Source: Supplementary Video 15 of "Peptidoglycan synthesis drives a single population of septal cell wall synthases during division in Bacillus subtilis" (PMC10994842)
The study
The authors image single molecules of the division transpeptidase PBP2B in live B. subtilis, and test how its motion relates to cell wall synthesis and to treadmilling of the tubulin homologue FtsZ.

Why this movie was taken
It belongs to a set of three (untreated, PC190723, FtsZ G106S mutant) filmed in cells lying flat, so position relative to the septal axis can be measured. Here, strain SH147 (HT-PBP2B, GFP-FtsZ, Δhag) is treated with 10 µM PC190723, which binds FtsZ and arrests its treadmilling. Rich medium, 30 °C, TIRF. Green: GFP-FtsZ, marking division septa; one still image under the whole movie. Magenta: HT-PBP2B, sparsely labelled with JFX554 so single molecules are visible; 500 ms exposure, one frame per second. Cyan: TrackMate tracks of molecules that passed the selection thresholds. Magenta circles are probably TrackMate detections; they and the yellow arrows are not explained. Single panel, several cells; clock 00:00 to 02:28 (min:s); scale bar 1 µm.

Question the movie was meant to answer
How, if at all, do PBP2B molecules move at division septa after PC190723 treatment, and where relative to the septal axis?

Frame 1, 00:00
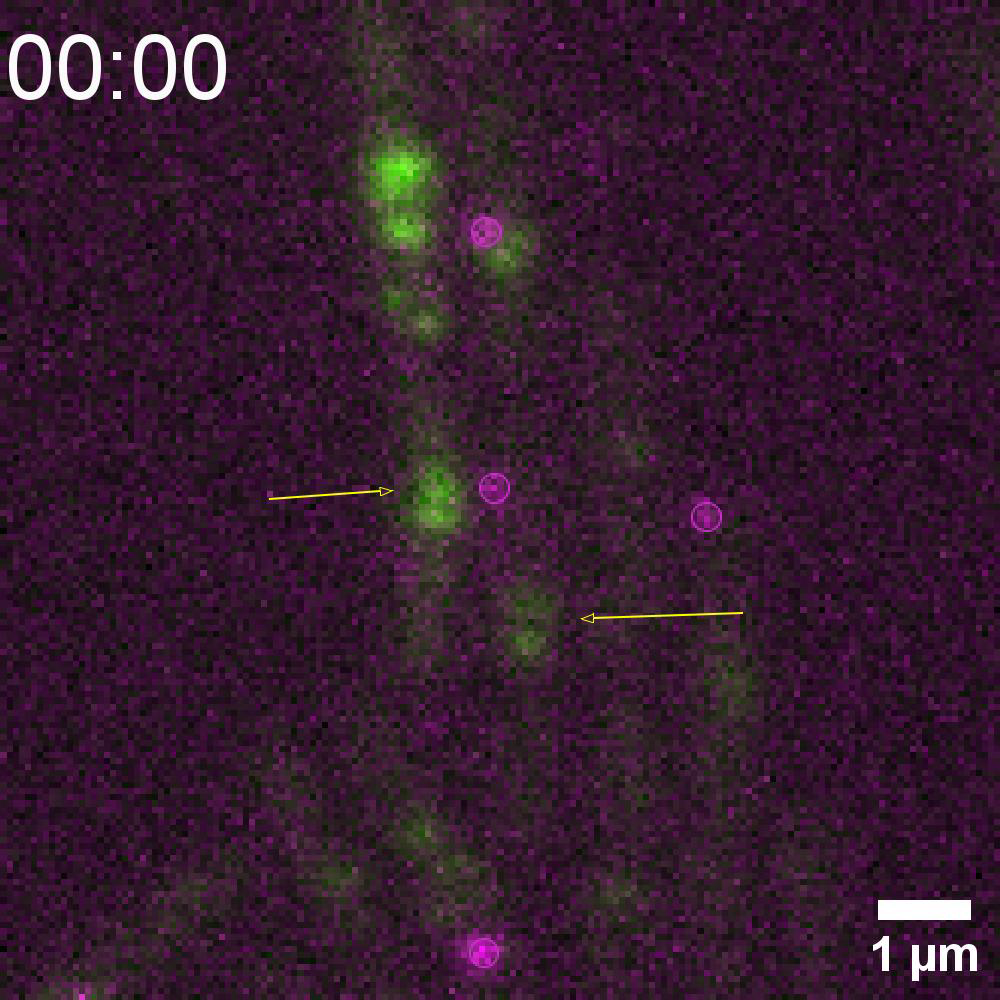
These are flat-lying *Bacillus subtilis* cells with division sites marked by FtsZ. FtsZ filaments form a ring at the inner membrane face and normally treadmill around it, adding subunits at one end and losing them at the other. PBP2B is a membrane-anchored transpeptidase that crosslinks new septal peptidoglycan, working with the glycosyltransferase FtsW. A PBP2B molecule could be carried by FtsZ, driven by its own synthesis, held still, or diffusing. PC190723 stabilises FtsZ filaments and arrests treadmilling, so any directed PBP2B motion that persists at septa would need another driver, most plausibly synthesis itself. Motion around the ring should run across the cell's long axis.

At the start, FtsZ is concentrated in patches along the cells, some paired or elongated along the long axis, including the arrowed sites. That could reflect drug-altered filaments or closely spaced bands; this still FtsZ image cannot separate these or show the arrest itself. Four PBP2B molecules are detected: one at the edge of an FtsZ patch, one near weak FtsZ signal, and two away from clear patches. Neither arrowed septum holds a detected molecule yet, which with sparse labelling does not mean PBP2B is absent. No tracks are drawn, so motion is still unknown.

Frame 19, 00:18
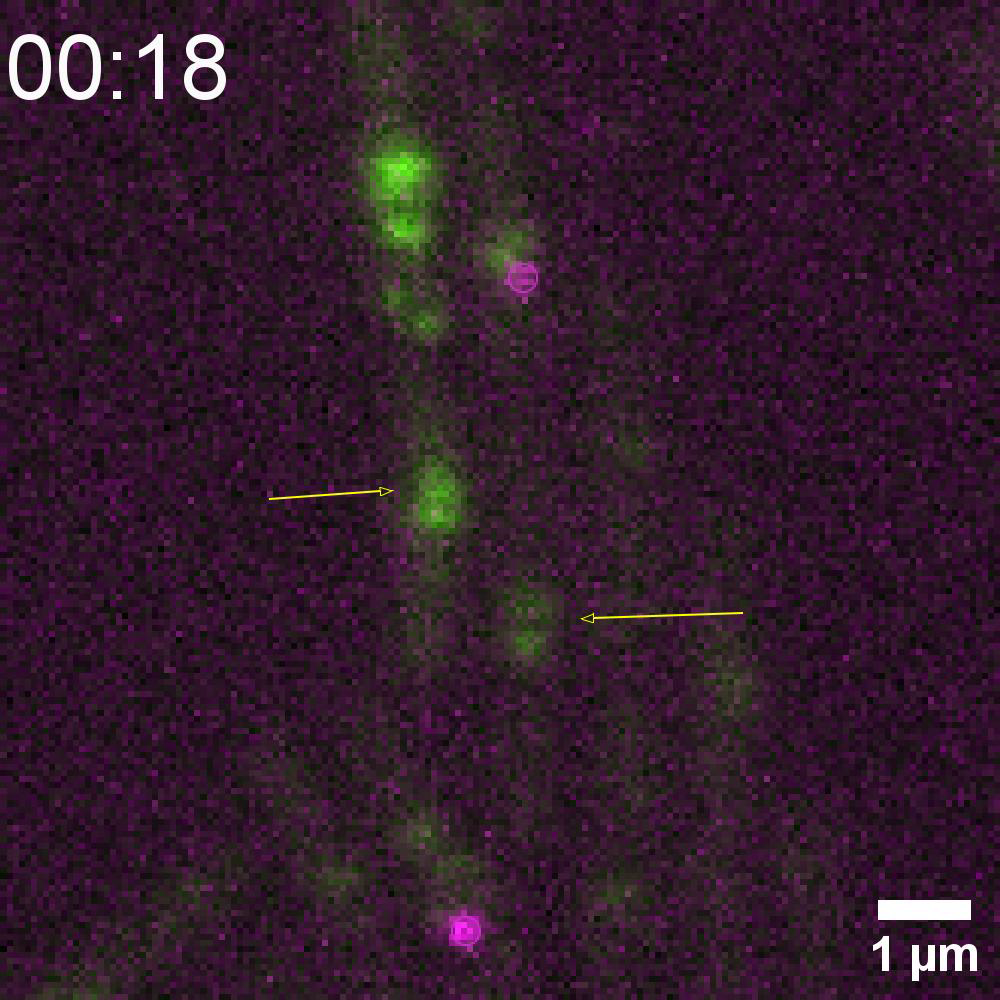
PBP2B shows no sustained directed movement along a septum yet. The detected molecules appear, shift and vanish, which fits membrane-bound enzyme that is not engaged in processive synthesis. The one followed longest, beside weak FtsZ signal near the lower end of the field, wanders back and forth within a few tenths of a micrometre over 18 s, as expected for confined or slow diffusion, or for several brief binding events. The molecule beside the left arrowed septum shifts 0.15–0.2 µm each second, moving away from that septum until 00:03, and is lost after 00:04. Such steps suit the 0.038 µm²/s diffusion reported for *B. subtilis* PBP2B outside the septum (PMC9525312), and are far faster than the 9–22 nm/s reported for engaged division enzymes in other bacteria (PMC9525312, PMC6386697).

At the upper right FtsZ patch, PBP2B is detected at the near edge until 00:04 and then lost. A molecule seen from 00:13 beside the patch steps back and forth by up to 0.3 µm per second along the cell, passes the FtsZ centre at about 00:17 and is at the opposite edge by 00:18. Diffusion along the membrane is thus probably delivering PBP2B to this site. Neither arrowed septum yields a clear detection, and no track is drawn, so synthesis-driven motion remains untested here.

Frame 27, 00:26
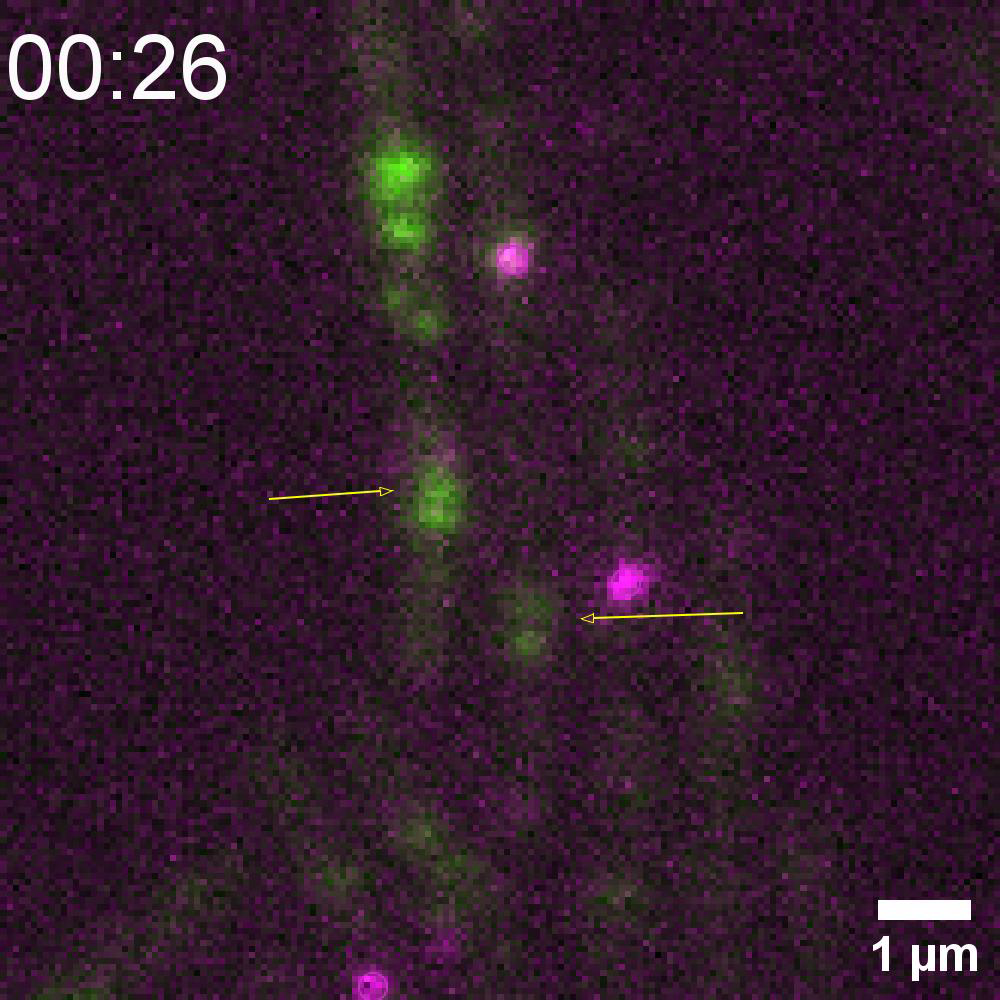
A PBP2B molecule now dwells at a division site for the first time. At the upper right FtsZ patch it is detected repeatedly from 00:18 to 00:26, staying within about 0.25 µm. It steps back and forth across the cell by nearly 0.2 µm until 00:23, then lies nearer the patch centre, shifted about 0.2 µm along the long axis. These steps are much larger than the localisation jitter of a spot this bright, so they fit PBP2B held loosely at the division machinery, or confined diffusion, better than a steady run around the ring, though 8 s is short for a slow synthase.

Elsewhere PBP2B remains mobile. A molecule touches the edge of the left arrowed septum at 00:24 and 00:25 and is not detected a second later, and a bright one appears about 1 µm beside the right arrowed septum, probably in a neighbouring cell. The lowest molecule shifts about 0.4 µm lengthwise by 00:23. The detection about 1 µm to its side at 00:25 is either fast diffusion or another molecule. No track is drawn yet.

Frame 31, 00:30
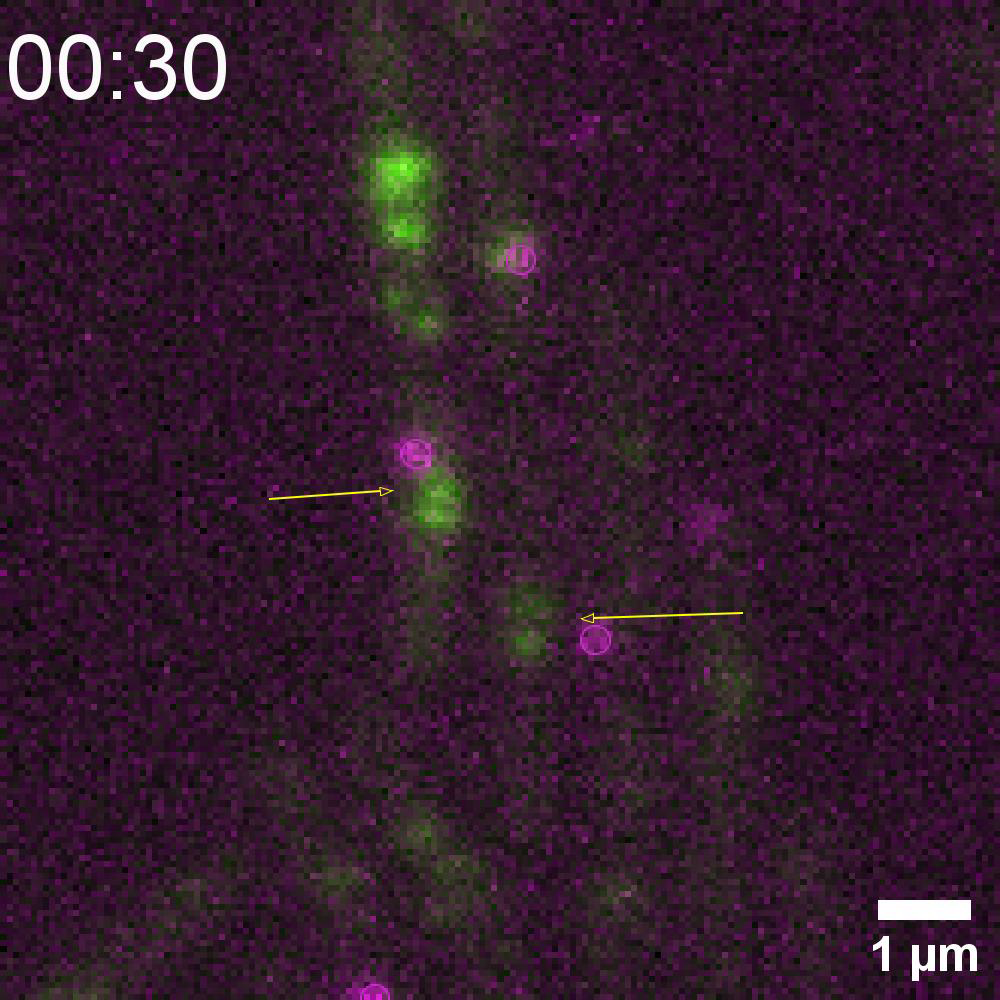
The PBP2B molecules that can be followed still jitter or jump rather than run steadily around a septum. At the upper right FtsZ patch, PBP2B remains close by, now about 12 s after it was first detected there. It drifts roughly 0.25 µm outward by 00:28 and is back near its starting position by 00:29. That reversal favours loose tethering or confined diffusion over processive synthesis, although its signal has dimmed and its position is less certain.

The bright PBP2B beside the right arrowed septum holds still until 00:27, then shifts nearly 0.2 µm across the cell by 00:28, about 0.4 µm lengthwise by 00:29 and another 0.25 µm by 00:30. If it is one molecule, it probably switched from held to diffusing. It dims as it moves, which could be motion blur, or one of two overlapping dyes bleaching.

Near the left arrowed septum, a molecule faintly visible at 00:29 is detected at 00:30, about 0.5 µm lengthwise from the FtsZ centre. It lies at the band's margin, too briefly seen to call bound.

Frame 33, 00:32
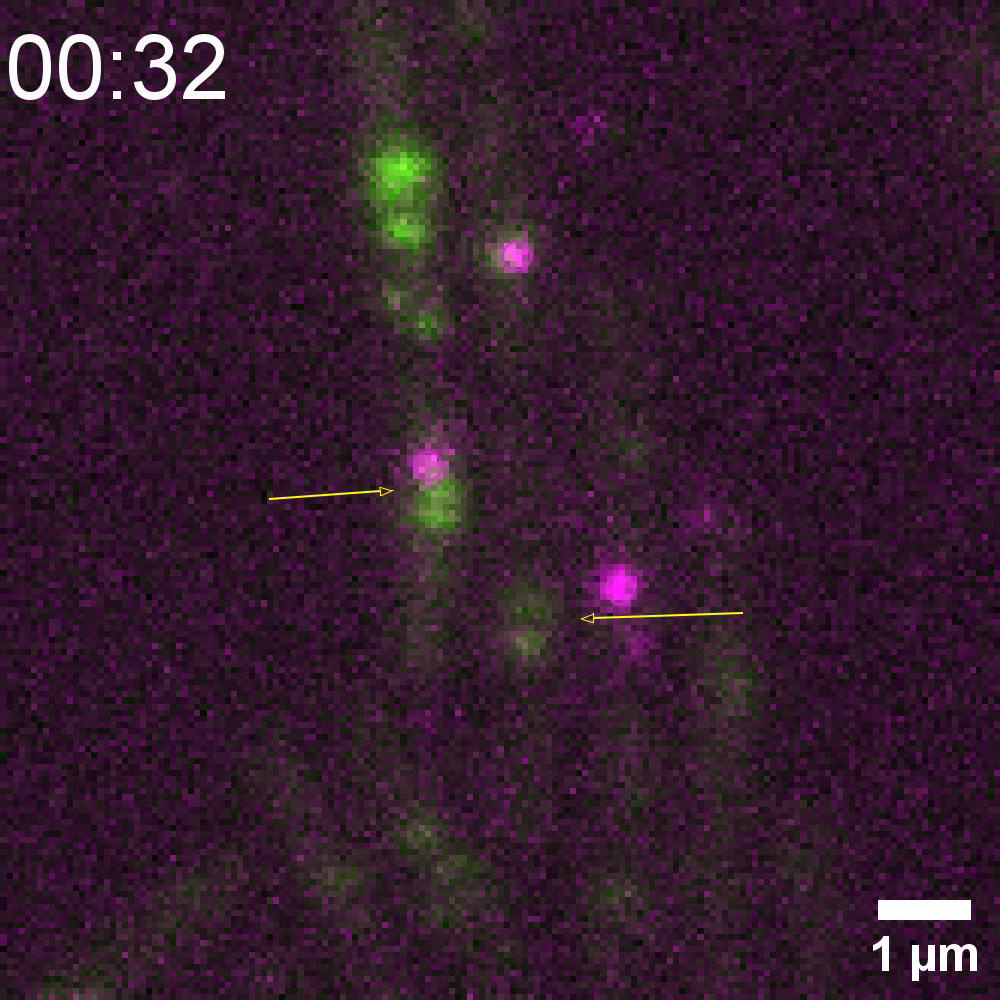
PBP2B is now held at two division sites, while PBP2B in the cell beside the right arrowed septum remains mobile. At the left arrowed septum, the molecule picked up at 00:30 persists and approaches the FtsZ centre, from about 0.6 to 0.45 µm away. It moves about 0.15 µm in the first second and 0.05 µm in the next, obliquely to the long axis. Both steps exceed the localisation jitter of a spot this bright, so the molecule really moved and slowed. This could mean capture by the division machinery, but two steps are too few to separate capture from confined diffusion. At the upper right FtsZ patch, PBP2B brightens but stays within about 0.1 µm, which extends its dwell to about 14 s.

Beside the right septum, two PBP2B molecules are detected at 00:31, about 0.7 µm apart, and bright and dim spots exchange places by 00:32. The earlier reading of one molecule released into diffusion is therefore less secure. No track is drawn yet.

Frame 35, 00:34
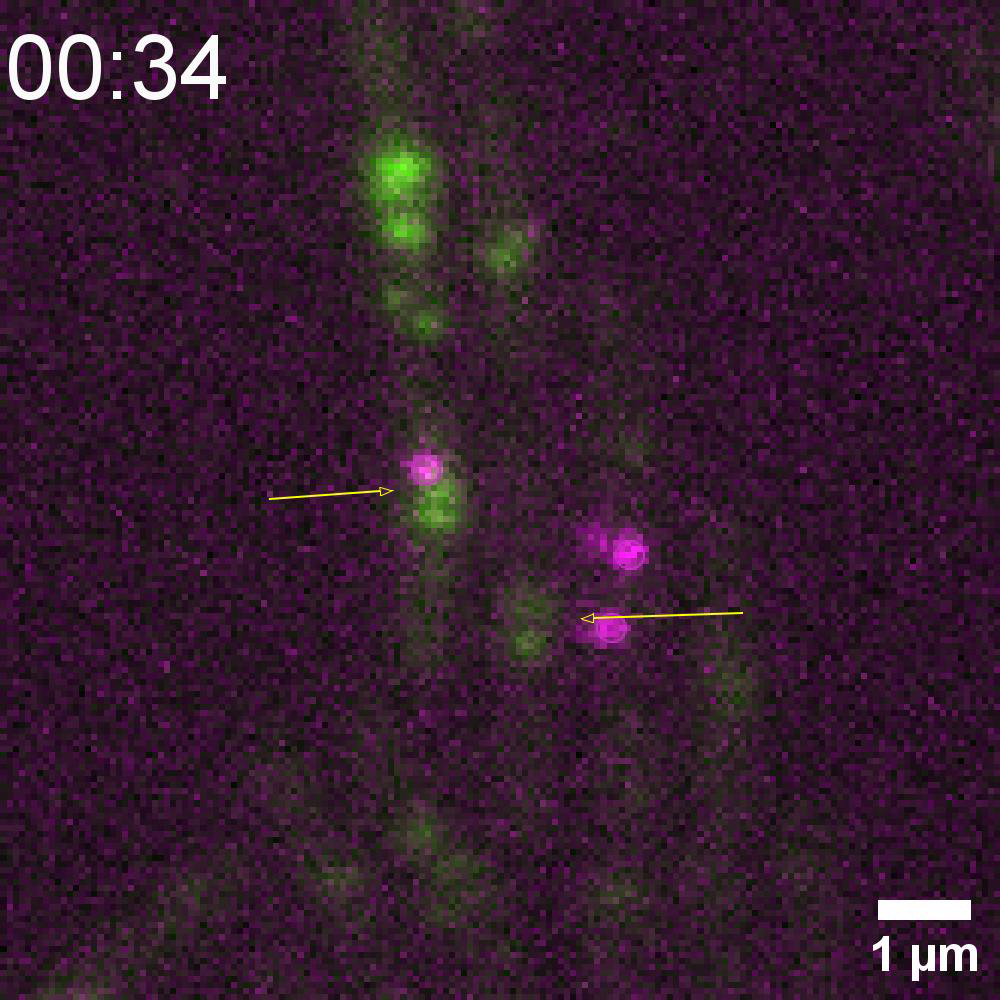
PBP2B at the left arrowed septum now stays put. From 00:32 to 00:34 it remains about 0.4 µm lengthwise from the FtsZ centre and shifts by no more than about 0.08 µm in any second, without going anywhere. After its small approach, this supports capture at the band's margin over free diffusion, which would usually carry it a few tenths of a micrometre each second. A synthase moving at the 9–22 nm/s reported for division enzymes in other bacteria (PMC9525312, PMC6386697) would barely show in 2 s, though, so slow synthesis is not excluded.

At the upper right FtsZ patch, PBP2B is still bright at 00:33 but gone a second later, apart from a weak trace at the patch's outer edge. Its dwell of about 15 s ended by release, bleaching or blinking; the abrupt loss cannot tell these apart.

In the cell beside the right septum, two comparably bright PBP2B molecules are now detected together, so the earlier one-molecule reading no longer holds. The upper one shifts roughly 0.2–0.3 µm each second, and the lower one about 0.3 µm before slowing, as in diffusion. A dim neighbour at 00:34 could be a third molecule or motion blur. No track is drawn yet.

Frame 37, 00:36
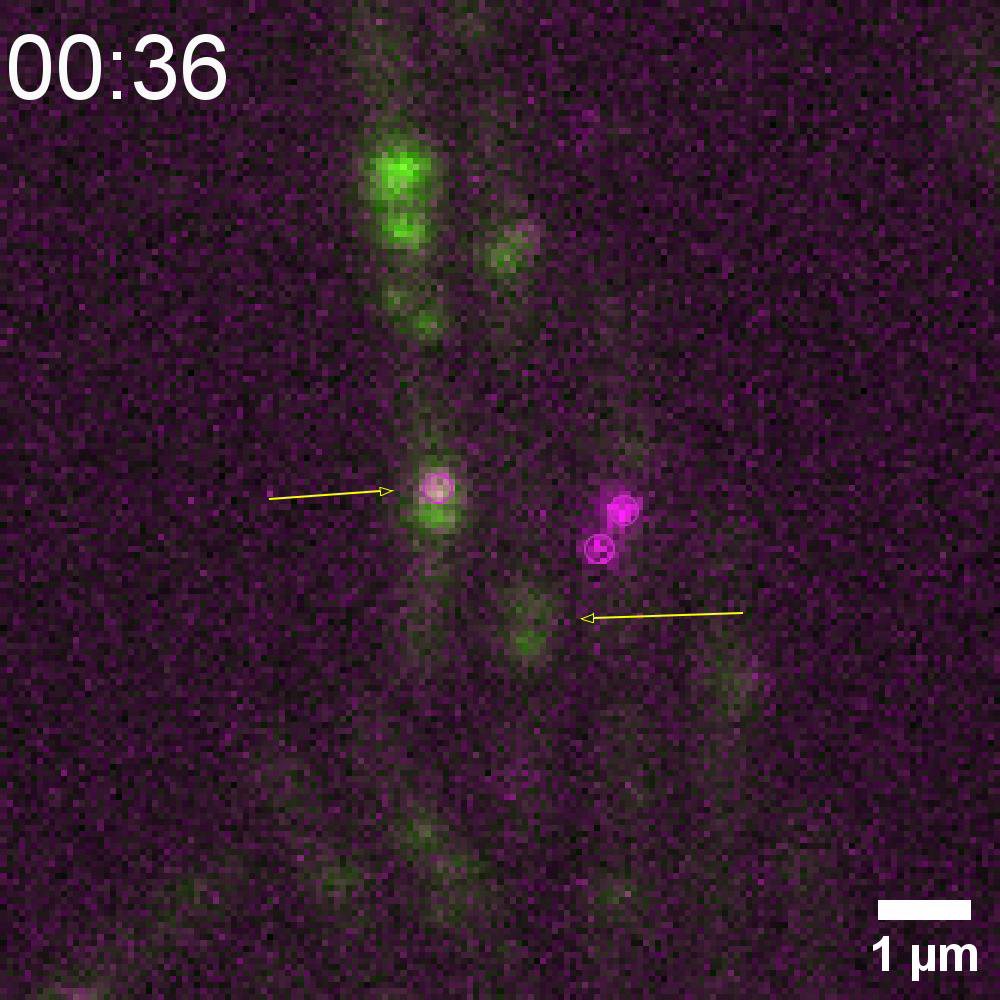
PBP2B at the left arrowed septum moves from the margin into the FtsZ band, which weakens my reading that it had been captured at the margin. It shifts about 0.1 µm across the cell by 00:35, dimming, then about 0.17 µm lengthwise by 00:36, ending within 0.2 µm of the FtsZ centre. A mostly lengthwise approach is not a run around the ring. It fits confined diffusion near the septum better, perhaps ending in binding. Even allowing for localisation error, the last step looks fast for a processive synthase.

In the cell beside the right septum, the upper signal merges into one bright, elongated spot at 00:35, then resolves into two molecules about 0.5 µm apart. That favours a third molecule over motion blur at 00:34. The lower molecule moves about 0.25 µm, dims and is lost, probably by bleaching, blinking or fast diffusion. At the upper right FtsZ patch, only the weak trace at its edge remains. No track is drawn yet.

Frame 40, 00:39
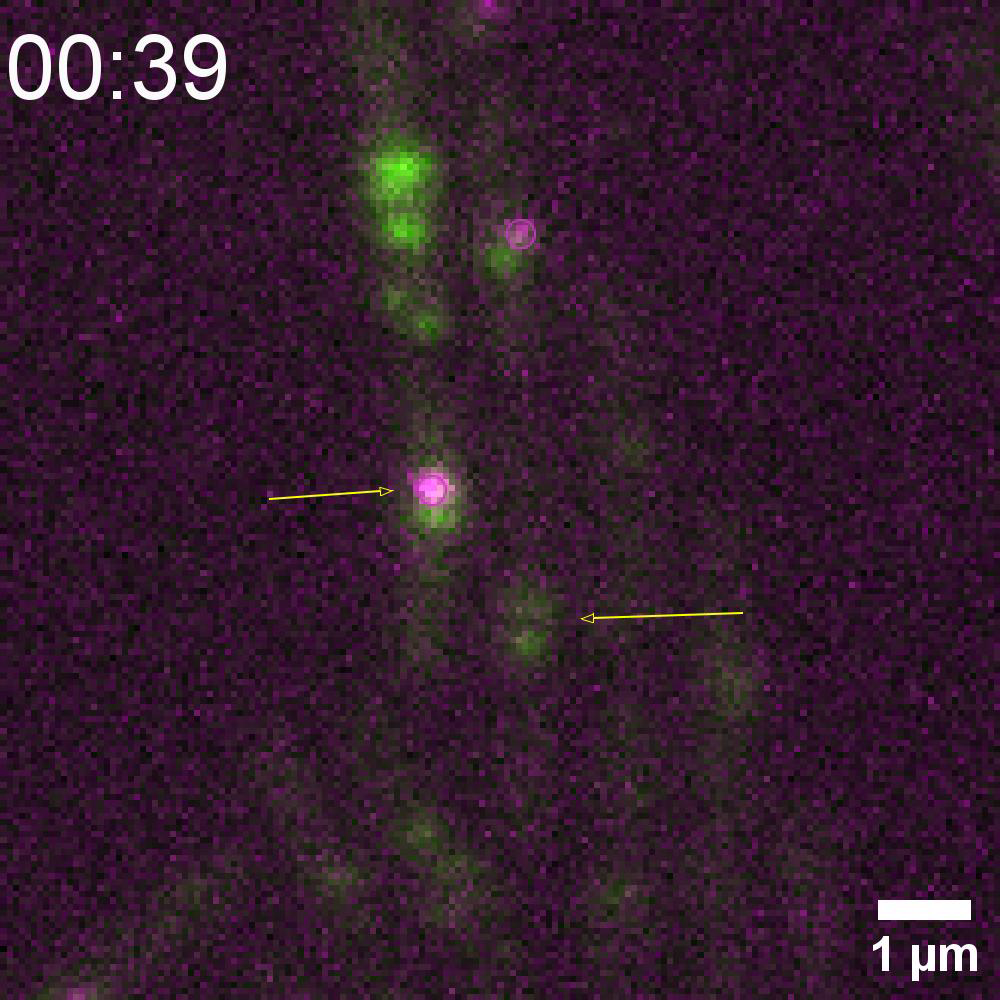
PBP2B at the left arrowed septum stays with the division machinery, now for about 9 s, but it is not advancing around the ring. It holds still from 00:36 to 00:37, steps about 0.1 µm outward along the long axis at 00:38, and is back by 00:39. Its net shift is under 0.1 µm, so this looks like binding or tight confinement. The outward step is several times the localisation jitter; because the signal also brightens and broadens at 00:38, a second labelled molecule arriving beside it could have pulled the apparent position outward without the first one moving. A very slow synthesis run remains possible.

In the cell beside the right septum, both bright PBP2B signals vanish by 00:37. Loss within one second fits bleaching, blinking or fast diffusion; it also reopens the possibility that one molecule moving during the exposure produced both spots.

At the upper right patch, the weak edge signal persists from 00:34 and is detected again at 00:39, about 0.35 µm from where the bright molecule had dwelt. PBP2B may have shifted there and remained, dim. No track is drawn yet.

